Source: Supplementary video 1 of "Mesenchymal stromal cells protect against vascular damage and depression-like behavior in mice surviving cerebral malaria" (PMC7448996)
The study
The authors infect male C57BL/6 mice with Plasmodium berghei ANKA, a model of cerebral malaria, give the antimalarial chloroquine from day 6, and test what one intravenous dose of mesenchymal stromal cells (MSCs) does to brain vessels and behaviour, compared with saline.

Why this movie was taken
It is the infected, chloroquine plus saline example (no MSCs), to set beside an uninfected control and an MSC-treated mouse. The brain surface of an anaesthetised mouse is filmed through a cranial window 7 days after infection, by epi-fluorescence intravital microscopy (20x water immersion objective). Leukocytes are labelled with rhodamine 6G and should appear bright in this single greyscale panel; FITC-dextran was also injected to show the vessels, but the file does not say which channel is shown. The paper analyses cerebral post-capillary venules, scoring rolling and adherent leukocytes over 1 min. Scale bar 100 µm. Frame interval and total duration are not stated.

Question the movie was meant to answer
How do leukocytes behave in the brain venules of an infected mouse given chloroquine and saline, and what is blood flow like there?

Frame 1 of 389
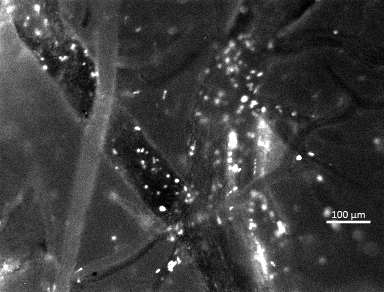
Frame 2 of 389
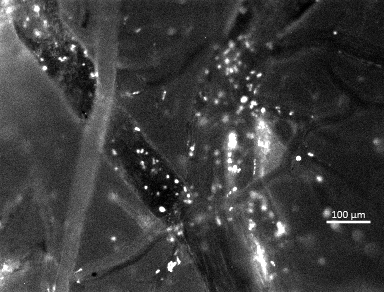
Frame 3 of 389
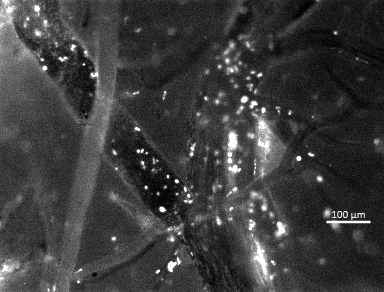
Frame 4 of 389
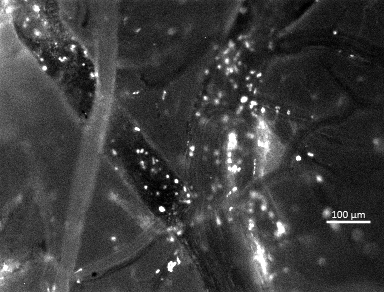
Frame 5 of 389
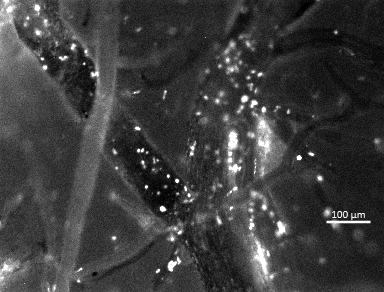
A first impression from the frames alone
A wide surface venule is stagnant while vessels at its mouth keep flowing. Labelled cells, including apparently mid-lumen ones, and the fine dark grain keep one arrangement for almost the whole movie, while red-cell streaks pass in the trunk and main vessel. A stopped vessel of this calibre would inflate any adherent-leukocyte count, because trapped cells look the same as integrin-arrested ones. The cause is not visible: a clot, leukocyte plug, low pressure gradient or window injury could each do it. Other work on this infection reports narrowed venules without complete occlusion, so full stasis deserves checking.

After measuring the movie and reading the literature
Stopped brain venule beside flowing vessels in malaria
In a film of one mouse with cerebral malaria, blood in one wide surface vein of the brain stands still along most of its visible length while the vein it joins keeps flowing, and the paper itself says that this film shows stopped flow.

What cannot be tested comes first. The file has no plasma channel, no clot label and no view upstream or downstream, so the cause of the stoppage is open, and the paper does not say which vessel segments were scored. The two other movies are not matched controls.

The first reader is right about what the film shows, for one venule in one mouse. The wide dark venule beneath the probable arteriole holds its blood still along most of its visible length. In its lower segment 1 of 50 tiles moves above the tissue range in the first half and 0 of 50 in the second; in the trunk it joins, 120 of 124 and 122 of 124 do. The change happens within a few pixels at the mouth. Fine lumen grain keeps a correlation of 0.95 over 20 frames, against 0.33 in the trunk.

Several measurements weaken simple versions of the argument. Labelled cells stay put in the venule (18 of 20 over two hundred frames), but so do 42 of 51 in the flowing trunk, so cell arrest does not prove stasis. In the upper static part only 6 of 11 and later 1 of 11 cells were refound, probably through haze and defocus. Frame-to-frame change misses a slow creep at the top-left end of the same venule, which longer lags catch. The arteriole also looks still by that measure. The case rests on static lumen texture that the arteriole lacks, stability at long lags, and no fast stream entering a slow trunk.

A thin side branch slows from about 7.5 to 0.5 px per frame at the end, and its streaks turn into separate dots. A second branch slows less. The trunk below the mouth does not slow steadily, so failing flow across the whole field is not shown. Low pressure or poor outflow is my best guess, with a plug, compression or window injury close behind.

The finding is not new. The paper says adherent leukocytes cause "stagnation of the blood cells and stasis of the flow" and cites this film. Earlier work on the same infection showed a blocked larger vessel beside one flowing normally (PMC3486917); another study saw no complete occlusion (PMC4256476).

What is left is a caution. The paper counts cells unmoved for one minute, and a Figure 3a arrow marks a wall cell in this static vessel. Cells held by stasis could be counted; that they were is not shown. One other group assessed only vessels with fast free-flowing cells (PMC4102563).

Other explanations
1. Leukocyte/platelet plug or thrombus: ~25%. For: many stationary labelled cells, the paper's own causal claim, blocked vessels reported in this infection (PMC3486917). Against: no bright mass spans the lumen in view; a red clot or a plug out of frame is not excluded.
2. Compression at the arteriole crossing, by swelling or by the open window/objective: ~20%. For: acute craniotomy, drift, late slowing during filming. Against: venule wide and dark on both sides of the crossing; no pressure data.
3. Normal zero-flow link in a surface venous network: ~10%. For: divergent trunk flow. Against: outlets not visible, packed static lumen.
4. Flow too fast to resolve, only wall cells static: ~5%. For: arteriole scores the same on frame-to-frame change; cell persistence is as high in the flowing trunk. Against: static lumen texture, no fast stream into a slow trunk.
5. Artefact (duplicates, fixed pattern, defocus): <3%. No duplicates; the same frames resolve trunk motion.
Rivals 1-3 and the low-pressure reading all accept stasis and cannot be separated here.

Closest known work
NEAREST: PMC7448996 (source, opened) states stagnation and stasis in this very video. New beyond it: only the per-segment measurement and the caution about counting.
PMC3486917 (opened, passages): nearest independent case. In PbA mice some microvessels of different diameters were occluded; Fig. 4 and Videos S4/S5 show a blocked larger vessel beside one with normal flow. Same: selective stopped vessel. Differs: plasma marker used, blockage attributed to arrested leukocytes, finer scale.
PMC4256476 (opened, passages): functional venule diameter 70.5%; "complete vascular occlusion ... was not observed". Opposite on full stasis; CBA mice, cortical vessels.
PMC4222339 (opened, passages): venous-efflux model; vessel centres stay perfused.
PMC4102563 (opened, passages): assessed only vessels with high-velocity free-flowing cells, for the monocyte-velocity result; so the confound is already guarded against elsewhere.
PMC3531520 (opened, passages): PbA + chloroquine, pial rhodamine counts and lower functional capillary density; no stopped wide venule in passages read.
PMC3118350 (opened, passages): adherent leukocytes rise with venular diameter; abstract cites occlusion and decreased flow.
PMC10944460 (opened, passages): reduced flow in large draining veins, not single-venule stasis.

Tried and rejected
Cell persistence as evidence of stasis: rejected, the flowing trunk keeps 45 of 51 cells. Frame-to-frame change alone: rejected, it misses the known top-left creep and scores the arteriole as still. Grain correlation alone: rejected, high in the FITC-like control lumen and in time-averaged trunk. Early trunk speed trend: correlation peaks too weak, 0.03-0.12. Block matching locks to zero in several trunk windows, so only direction was used. Time: vibration near 0.29 cycles/frame would fit breathing at ~6.5 fps if the film is 1 min, inference only, so no µm/s is given. Comparing my 20 spots with Fig. 3c: not used, scored segments unknown. Searches on pial zero-flow links and on stasis confounding adhesion counts: no direct match.

